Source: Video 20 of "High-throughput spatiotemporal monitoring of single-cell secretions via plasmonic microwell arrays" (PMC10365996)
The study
The authors place single cells in microwells on a gold nanohole sensor. Molecules binding to the gold change the light transmitted to a camera, so material leaving a cell can be mapped without labels.

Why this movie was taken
It belongs to the cell-death experiments. One human K562 leukaemia cell was treated with 10 µM shikonin to induce necroptosis. The gold carries no receptors, so any released material can bind. This is a computed map, not a direct image of the cell: colour is the absolute intensity change at each pixel relative to the first image, after background correction (dark blue 0, dark red 12,000). Positions occupied by the cell are masked out, as are areas outside the well or a hand-chosen region; masked pixels are set to zero. The dotted circle is not explained; it may be the well border. Single panel; frames 2 min apart; printed clock 0 to 234 min, which may not start at treatment. No scale bar.

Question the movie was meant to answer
Does signal appear on the sensor around the cell, and if so when, where, and how does it change over time?

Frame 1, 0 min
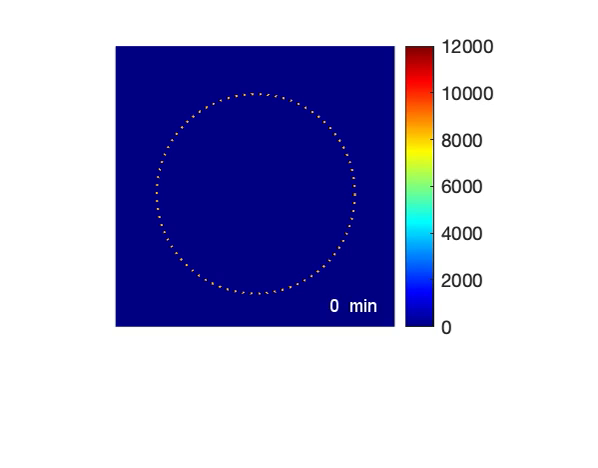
A single K562 cell, a human leukaemia cell that grows in suspension, sits in a microwell above bare nanostructured gold. While it lives, its plasma membrane holds in a concentrated store of proteins, nucleic acids and metabolites. Shikonin is meant to break that barrier by necroptosis. In work on other cells, RIPK1 and RIPK3 activate MLKL, which moves to the plasma membrane and permeabilises it; the cell then swells and spills its contents, including danger signals such as HMGB1. Apoptosis, by contrast, keeps the membrane closed until late. The gold carries no receptors, so it cannot name what escapes, but proteins and debris that stick to it change the local refractive index and so the transmitted light. The experiment asks when the membrane fails, whether contents leave in a burst or a slow leak, and on which side of the cell they land.

The map now reads zero throughout, inside and outside the dotted circle that probably marks the well. This is the reference image, so zero is set by the calculation and does not show that the cell is intact or has released nothing; anything already bound is subtracted. The cell itself is masked, so its position and health cannot be read here.

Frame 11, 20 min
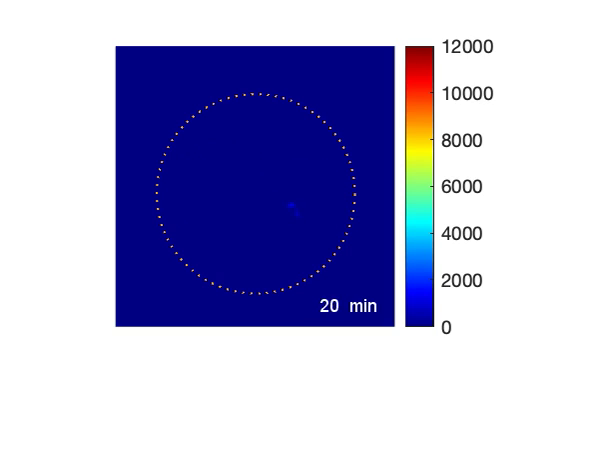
The cell has not emptied itself over these 20 minutes. A full membrane rupture should send soluble protein across the small well within minutes and coat much of the bare gold, yet nearly all of the readable surface stays at zero. Any leak of soluble contents is therefore below what this map can show, which fits a membrane that is still largely closed while any death signalling proceeds inside. The companion light movie of this cell agrees: it stays round with a dense, dark centre up to 20 min.

The one change is probably a small particle that drifts in and settles, off-centre in the well. A trace is barely detectable at 6 min. At 8 min a clear patch lies rather nearer the cell, and by 10 min it has moved a little over half a mask width farther from the cell, where it stays to 20 min as a small curved patch at roughly a tenth of the scale or less. Spilled protein would not travel as one compact patch, and the patch is always more than a mask width from the cell's edge, so neither secretion nor a bleb on the cell body fits well. Whether this cell shed the particle cannot be told.

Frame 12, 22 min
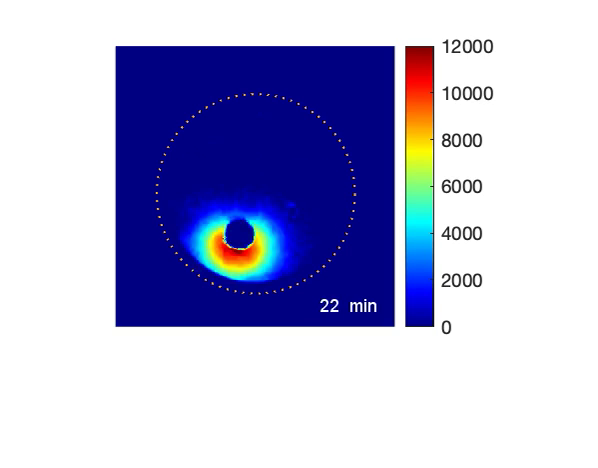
The cell's plasma membrane has probably failed, spilling part of its contents between 20 and 22 min. A halo now surrounds the masked cell, close to the top of the scale beside it and fading smoothly over one to two cell diameters. That reach and gradient suit material escaping and sticking to the gold better than a swelling cell edge, and a jump from near zero within one interval suits a burst rather than a slow leak. In the companion light movie the cell's dense centre turns paler in the same two minutes while the gold around it darkens, as expected if the cell is losing mass. This fits necroptosis but does not identify MLKL pores or exclude another lytic death.

Signal is strongest between the cell and the nearest well wall, perhaps because the breach faces that way or the wall traps material; the sharp outer edge there is probably the analysis boundary. Far gold stays near zero, so my earlier expectation of broad coating was wrong: sticky or bulky contents are probably captured near the source. The particle that settled earlier stays where it was.

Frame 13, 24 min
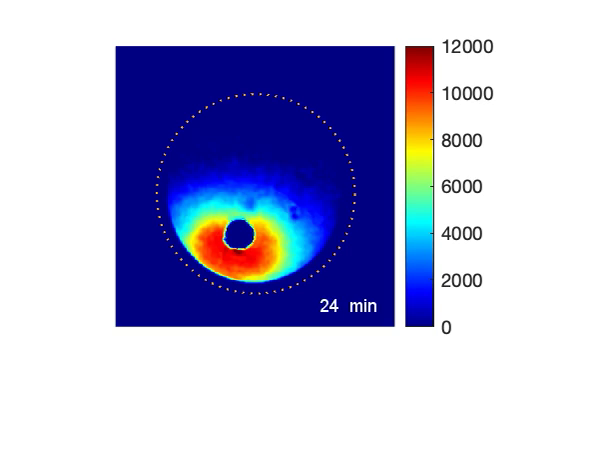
The dying cell is probably still losing its contents, or material released earlier is still reaching the gold. The halo has widened to the nearby analysis boundary and to about the middle of the well, and the captured total has more than doubled since 22 min. Release or capture therefore continued past that first jump, which accounted for roughly two-fifths of what the gold now holds.

Next to the cell, however, signal has hardly risen above its earlier peak of roughly 10,000 to 11,000, and that level has spread outward as a plateau. Probably the nearest gold is filling with adsorbed protein, so later arrivals bind farther out, although a sensor response that levels off would look similar. Free protein should cross a well of this size within about a minute, so the slow front favours capture along the way. The far side of the well remains near zero.

The site of the earlier particle now reads lower than its surroundings, as though debris there blocks binding or its own opposite-signed change cancels part of the gain.

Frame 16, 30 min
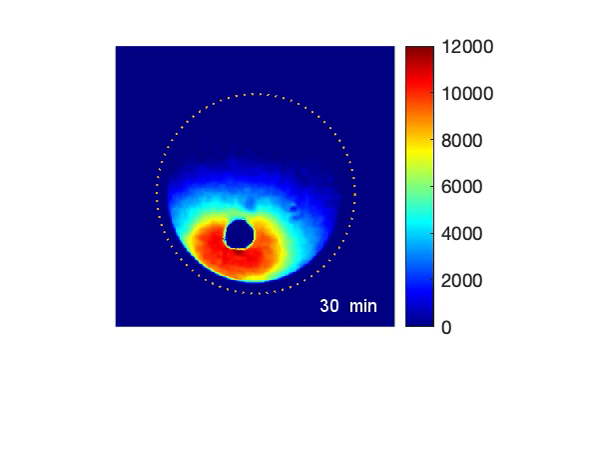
The burst from the dying cell is largely over, leaving at most a slow trickle of material that sticks to the gold. Between 24 and 30 min the halo keeps almost the same shape and height, with only its faint outer fringe creeping toward the far side and the side of the well. Most of the captured material therefore arrived within about four minutes, after 20 min and by 24 min.

Filled binding sites alone cannot explain the stop, because gold farther out still reads low and could take more. More probably the supply of sticky contents has run down, with the rest held in the nucleus and cell remnant. The weak fringe growth could be residual leakage, or bound material letting go and rebinding farther out.

The steep gradient also holds without blurring or fading. A dissolved cloud would even out across the well in this time, so this supports firmly adsorbed material. The map still cannot say which form of lytic death occurred.

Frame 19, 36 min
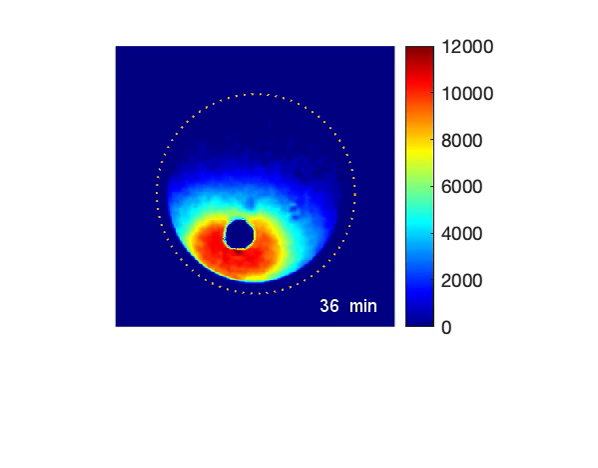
The dead or dying cell releases almost nothing more that the gold can capture. The plateau around it, the steep fall-off and the low reading on the far side all hold from 30 to 36 min, so the spill remains a single burst lasting a few minutes.

The adsorbed layer is also stable. Loosely held protein would wash off or even out, so what landed is probably bound tightly, as proteins often are on bare gold, or is bulky debris. Whether the cell is truly empty cannot be read, since contents that stay inside or do not stick go undetected.

The outermost fringe barely moves until 34 min, then turns slightly higher and grainier toward the far side at 36 min. A one-step change that faint may be background drift. This weakens my earlier suggestion of continuing leakage or rebinding; a steady advance in later frames would be needed to revive it.

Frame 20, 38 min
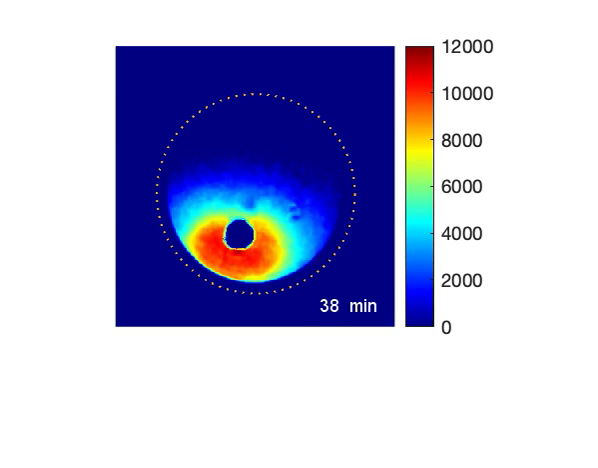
The dead or dying cell shows no new release between 36 and 38 min, and the layer it left on the gold keeps its shape: high beside the cell and toward the nearest wall, falling steeply to near zero on the far side. The faint, grainy rise that reached toward the far side at 36 min has gone again. Released protein that had spread there and bound would not be expected to vanish in one step, so that rise was most likely background drift, and it no longer counts as a hint of continuing leakage or rebinding.

The plateau beside the cell also reads very slightly lower. If adsorbed protein were coming off, it should fall steadily over later frames; a small dip together with the fringe is better explained by the same background shift. The two low spots within the halo stay in place, as expected for fixed debris or surface features.

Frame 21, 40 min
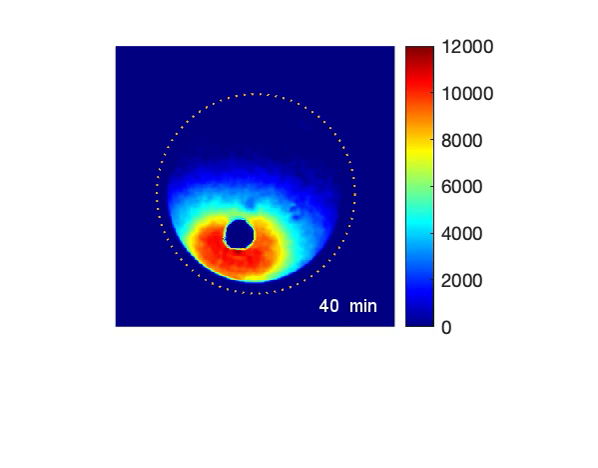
The dead or dying cell again adds nothing measurable to the gold between 38 and 40 min, and the adsorbed layer stays put. The plateau beside the cell holds near 10,000, with the same steep fall toward the far side. The slight dip at 38 min has not deepened, which argues against steady loss of bound protein and supports the background-shift reading.

The outermost fringe is faintly grainier again toward the far side, but this is no larger than the flicker at 36 and 38 min, so it is not evidence of renewed leakage.

About 16 minutes after the main rise, the material still lies mostly where it first landed. That fits a single spill captured almost irreversibly by bare gold. Slow release of poorly sticking contents, or of amounts below this flicker, would still go unseen.

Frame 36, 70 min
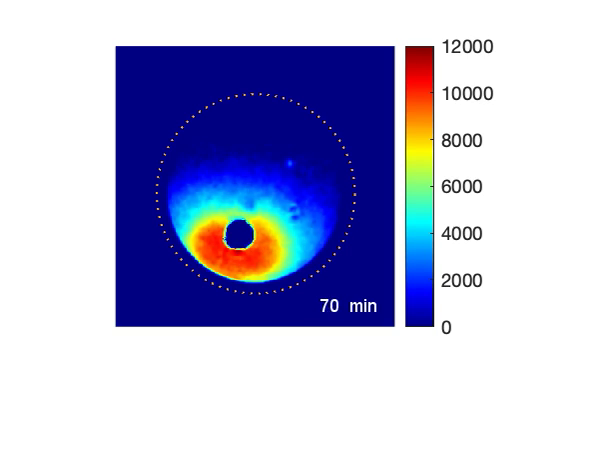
The dead or dying cell makes no second release over these 30 minutes, and the layer it spilled stays almost where it landed. Between the cell and the nearest wall the plateau is about 2% lower at 70 min, while gold toward the middle of the well reads about 3% higher. A uniform background shift would move both the same way, but changes this small cannot yet be separated from uneven drift. The captured total and the steep fall toward the far side hardly change some 45 minutes after the burst, so wholesale detachment is unlikely and tight adsorption is favoured.

The one new event is a compact spot beyond the halo's outer fringe, well away from the cell. It appears between 42 and 44 min and then stays in place at roughly 2,000 to 2,500. Its persistence separates it from the earlier flicker. Dissolved protein would leave a gradient, so this is more probably a single particle settling onto the gold, such as a membrane fragment or vesicle shed by the cell. Its origin was not seen, and it could equally be unrelated debris, or a particle already there that moved.

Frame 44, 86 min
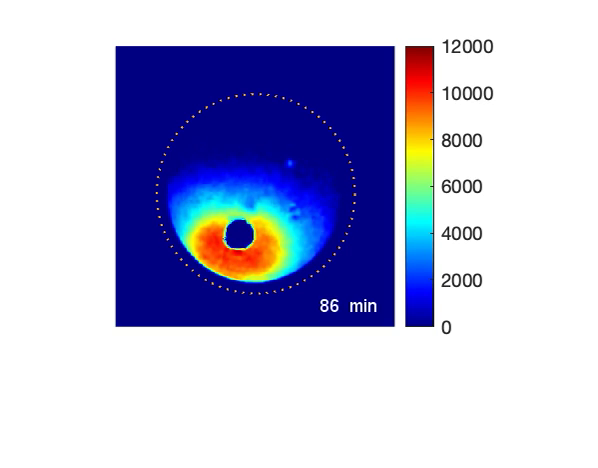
The dead or dying cell releases nothing further that the gold detects between 70 and 86 min, and its adsorbed contents stay in place. Just over an hour after the burst, the plateau beside the cell, the steep fall toward the far side and the low spots within the halo are all still there.

The layer reads about 2% lower at 86 min, and its faint outer edge draws back a little toward the cell. Most of this comes in one step between 80 and 82 min, followed by a small rise and fall, so a shift in background explains it better than protein steadily coming off. A very slow loss from the plateau remains possible, and only a continued decline would show it.

The compact spot beyond the fringe has neither moved, spread nor clearly faded since it appeared. Whatever its origin, it behaves like a particle stuck firmly to the gold rather than one drifting past or dissolving.

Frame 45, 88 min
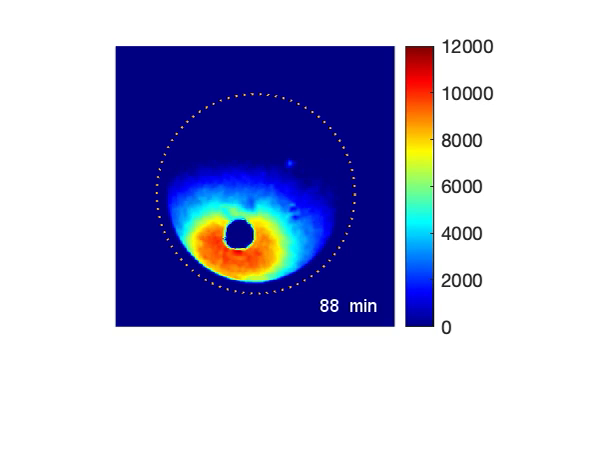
A small particle has probably come to rest or drifted low over the layer beside the dead or dying cell between 86 and 88 min, rather than the cell releasing more material. The one local change lies close to the cell, on the side facing the middle of the well: a compact patch about a third as wide as the cell mask, reading lower by roughly a thousand, with a slight rise just beyond it. A thin strip of unchanged layer separates it from the mask. A fresh spill should raise the signal and fade outward from the cell, so this is not one. A bleb or moving corpse edge would be expected to touch the mask, and the cell's outline in the companion light movie does not shift. A piece of adsorbed layer lifting off is also possible, and one frame cannot separate these or show that the change will last.

Elsewhere the plateau dips about 3% and the faint fringe draws back with it. A drop shared by both still suits background drift, though two successive declines make slow loss of bound material harder to dismiss. The compact distant spot stays fixed.

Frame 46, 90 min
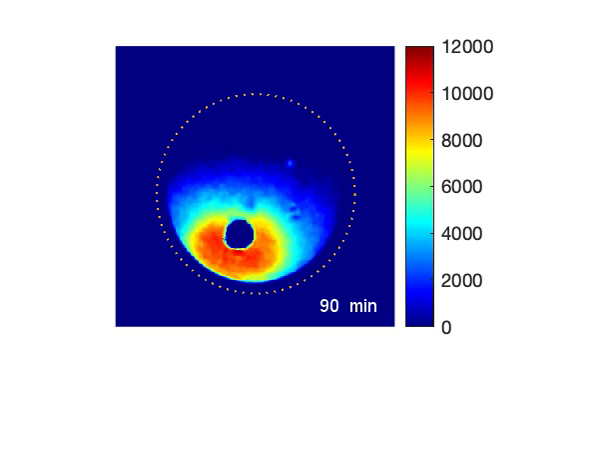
The layer spilled by the dead or dying cell is intact, and the disturbance beside the cell at 88 min was only passing. By 90 min the low patch has gone and the gold there reads as it did before. Adsorbed material that had lifted off would not be expected to return to the same place within two minutes, so I now drop that explanation. More probably a small piece of debris drifted low over the gold and away again, acting on the transmitted light without binding. An error in that single frame is also possible.

The plateau and faint outer fringe have both risen slightly, recovering much of the dip at 88 min. Bound protein leaving the gold would not recover together like this, so background drift explains that dip better than slow loss. The rise is equally no sign of new release. The distant particle stays fixed.

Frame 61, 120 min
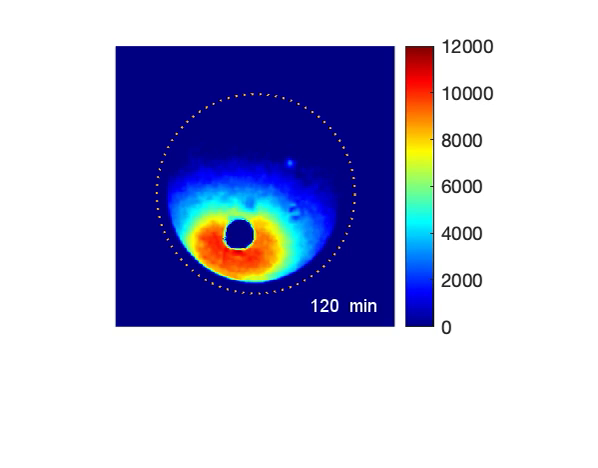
The dead or dying cell makes no new burst that the gold can detect between 90 and 120 min, and most of the layer it spilled stays fixed. Nearly 100 minutes after the burst, the plateau beside the cell is still just under 10,000, the far side is still near zero, and the low spots within the halo have not filled in.

Gold on the cell's mid-well side, however, is slowly gaining signal: it reads about 5% higher than at 90 min and about 14% higher than at 30 min. The plateau toward the nearest wall holds over this interval, about 4% below its 30-min level. A uniform background shift cannot raise one and lower the other. A little residual material may be trickling out and landing there, or bound material may be slowly redistributing, but a slow, uneven change in illumination or focus could mimic either.

The disturbance near the cell at 88 min has not returned, so whatever passed did not settle there. The distant particle stays in place and reads slightly higher.

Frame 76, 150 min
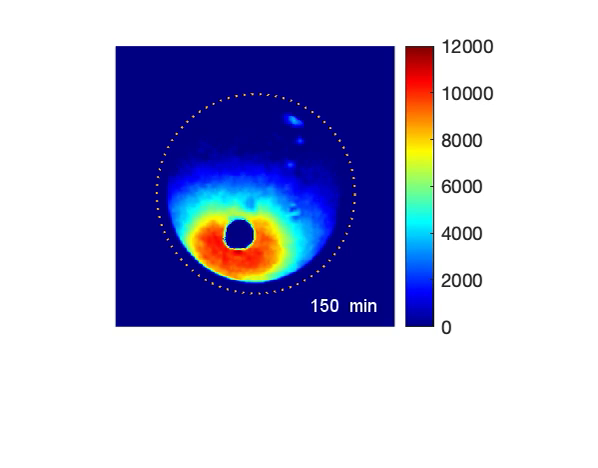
The dead or dying cell shows no second burst. The layer around it keeps its plateau and steep fall-off from 120 to 150 min, more than two hours after the burst began, while the slow gain on its mid-well side continues by about another 4%. The captured total hardly changes, so any continuing leak is small.

What changes more clearly is a little particulate matter on the nearly bare far side of the well. Between 132 and 134 min the distant particle dims and shifts very slightly, and in the same step a second small spot appears beyond it and then stays. A piece may have broken off and resettled, but the movement was not seen. My claim that the first particle was stuck firmly was therefore too strong.

By 150 min a larger, elongated patch of roughly 3,000 to 4,000 also lies near the far wall. Its compact shape, with no gradient leading from the cell, suits debris better than freshly spilled protein. It may be a corpse fragment or material from outside the well, and a single frame cannot show whether it has bound or is only passing.

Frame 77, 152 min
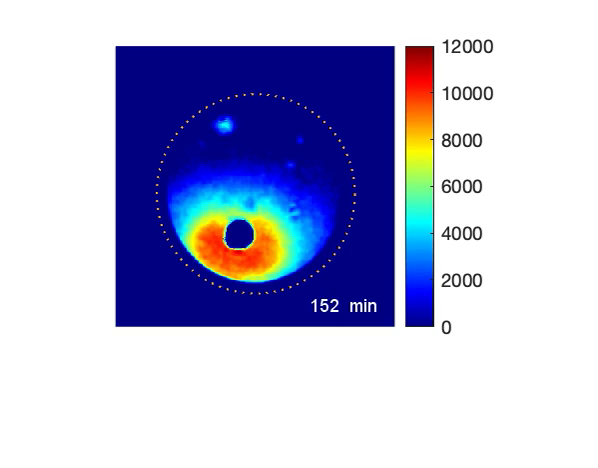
The dead or dying cell again releases nothing measurable; the new activity is loose material moving over the far side of the well. The elongated patch near the far wall has gone by 152 min, leaving near-zero gold, and a rounder one, about half the width of the cell mask and about a third stronger, lies roughly two and a half mask widths away along that side. This is probably one piece of debris that drifted and turned, though two separate particles would look the same. Either way, the first patch had not bound.

Such a jump in two minutes is long for something this size moving by diffusion alone, so fluid currents probably carried it. Corpse fragment, outside debris or even a swimming contaminant all remain possible.

The two small spots stay in place, as bound particles should. They, the plateau and the faint fringe all read slightly lower together, which again suits background drift better than loss of adsorbed protein.

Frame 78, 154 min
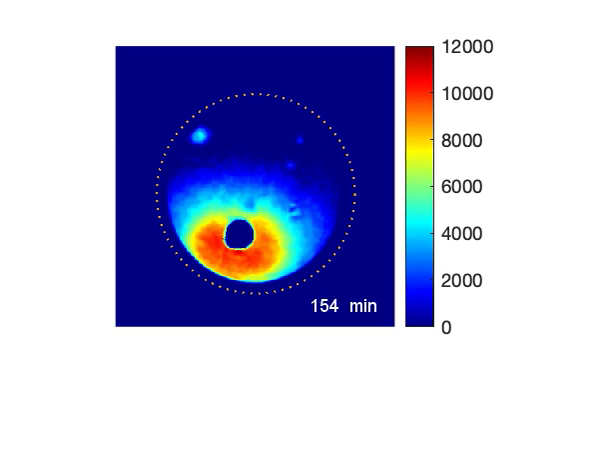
The dead or dying cell releases nothing new between 152 and 154 min; a single loose body is still travelling across the far side of the well. The rounded patch has moved a little under one mask width, closer to the side wall, and the gold it left reads near zero. It keeps roughly the same size and strength, which favours one moving particle over two separate ones and rules out a growing deposit of secreted protein.

The step is shorter than the previous one but probably still several times what diffusion alone would give a body this size. Gentle currents in the well are the likeliest cause, though self-propulsion remains possible. The body need not be touching the gold, since something this large can scatter or absorb the transmitted light from higher in the fluid. Its origin, from the corpse or from outside the well, is still unknown.

The two small spots and the adsorbed layer hold unchanged, so whatever moves the body does not dislodge bound material.

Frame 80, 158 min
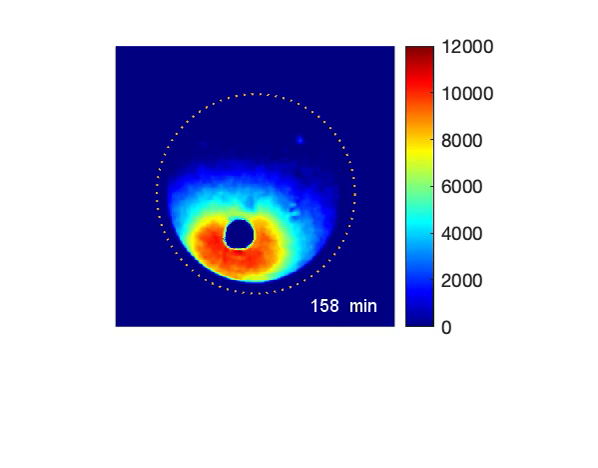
The dead or dying cell still adds nothing measurable to the gold, but loose material on the far side of the well keeps changing. The travelling body is gone by 156 min and does not reappear at 158 min, so it never bound. It probably drifted up, out of the readable region or under a mask.

Between 156 and 158 min the first small particle, held there since about 44 min, also disappears, leaving only the low signal of the surrounding fringe. Its earlier shift and dimming suggest it was weakly attached and has now detached, perhaps carried off by fluid or a passing body, though neither was seen; one frame cannot show that the loss is lasting. The second spot remains.

The spilled layer keeps its plateau and steep fall-off. That contrast supports many tight contacts between adsorbed protein and gold, and few under a single particle.

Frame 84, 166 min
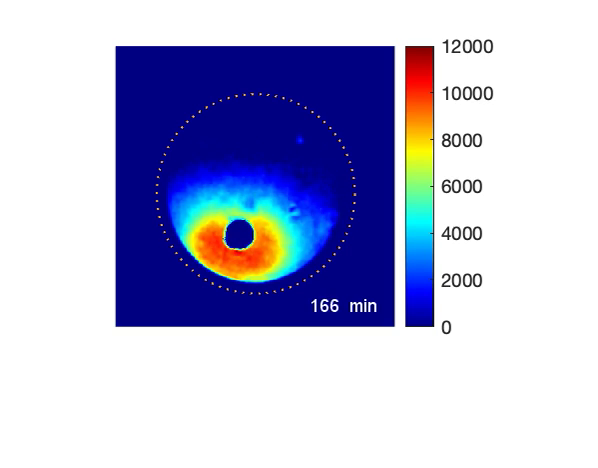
The dead or dying cell still releases nothing the gold can detect between 158 and 166 min; the one new change is probably loose material arriving at the edge of the spilled layer. At 166 min, a small stretch beside the side wall, well away from the cell, rises by roughly 1,000 above the low halo signal there, having shown nothing at 164 min. The layer between it and the cell does not rise, so a fresh spill is unlikely. The travelling body or another piece of debris drifting back into view would fit, but one frame cannot identify it or show whether it has stuck.

The first small particle has not returned as a clear spot, so its loss is lasting and detachment now looks likelier than a passing disturbance. The second stays fixed. The plateau and far fringe read very slightly lower at 166 min, within earlier background drift, and the steep fall-off from the cell persists.

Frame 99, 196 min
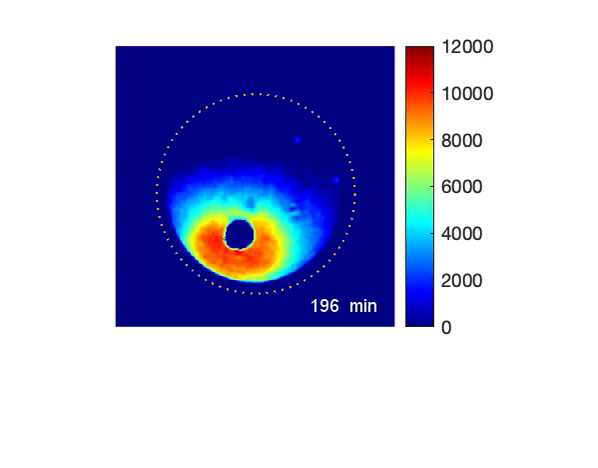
The dead or dying cell makes no second burst between 166 and 196 min. Nearly three hours after the burst, its spilled layer keeps nearly the same plateau and a steep fall toward the far side, with the mid-well side still a few percent higher than at 166 min, so most of what bound at first contact is still held.

Otherwise only loose particles change. The rise beside the side wall at 166 min is gone by 168 min, so that material was passing rather than stuck. The second small particle vanishes at 170 min, is back at 172 min, then is missing from 174 to 186 min, so I was wrong to treat it as fixed. At 188 to 190 min a similar spot returns almost where it was, slightly displaced, and by 192 min another has appeared near the side wall; both remain at 196 min.

This blinking and near-return suggest one weakly tethered particle lifting off and resettling, or a sticky site catching a new one. Neither was seen happening, and the particles' origin remains unknown. Both spots are too compact, and too separate from the halo, to suggest renewed protein release.

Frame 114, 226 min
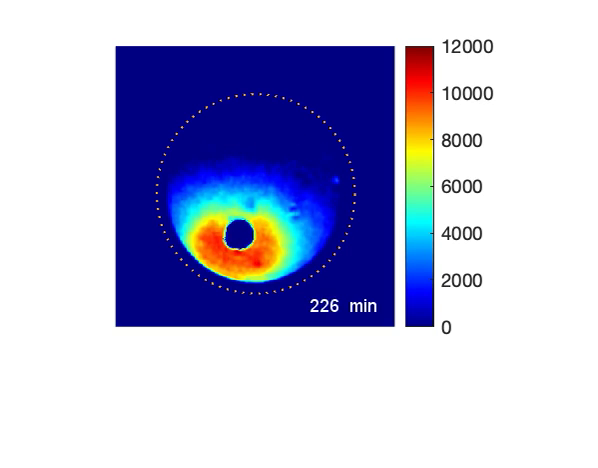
The dead or dying cell still shows no second spill between 196 and 226 min. More than three hours after the burst, its adsorbed layer keeps its plateau and a steep fall-off, so bare gold has held most of what it caught.

Again, particles make the clearest changes. The small far-side spot dims from about 206 min and is gone by 214 min. This gradual fading suggests a weakly tethered fragment slowly lifting away, or a vesicle emptying or flattening, rather than one abrupt detachment. The spot near the side wall stays put.

Between 220 and 222 min, a compact spot of roughly 11,000 appears within the plateau, between the cell and the nearest wall, and it keeps its place and strength to 226 min. The layer around it does not rise, so a particle that has settled there, perhaps shed by the corpse, fits better than leaking protein. The reading can evidently still climb there, which slightly favours filled binding sites over a maxed-out sensor as the cause of the plateau, unless the particle simply scatters light.

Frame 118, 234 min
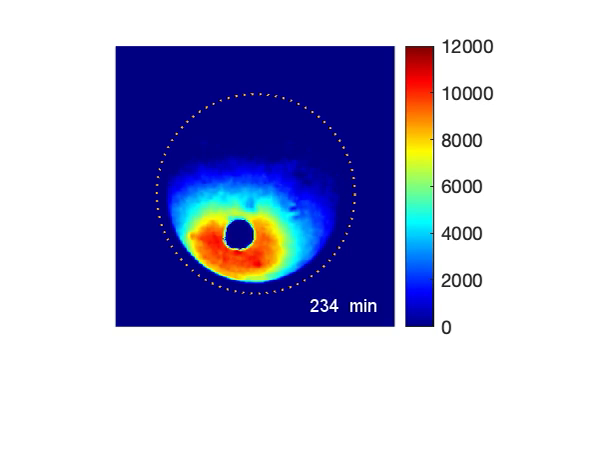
The dead or dying cell ends the recording without a second spill; the new events between 226 and 234 min are particles on or near its adsorbed layer. The compact spot between the cell and the nearest wall stays in place, so that particle has probably settled and stuck. A second small raised point appears at the plateau's outer edge by 228 min, on the side of the cell nearest the side wall, and also persists. Neither spreads, which fits settled debris better than leaking protein. On the opposite side of the well, the spot near the wall vanishes between 228 and 230 min and does not return, so that particle was only weakly held.

The faint fringe is slightly grainier at 234 min, within earlier flicker. Overall, the cell lost most of its detectable contents in one burst between about 20 and 24 min, and bare gold has held most of them for some 3.5 hours. Since 30 min the wall side has fallen about 5% and the mid-well side has risen about a fifth, with the total nearly flat, so slow redistribution, a small trickle or uneven drift remain open. That supports lytic death, as expected for necroptosis, but the map alone cannot identify the pathway.

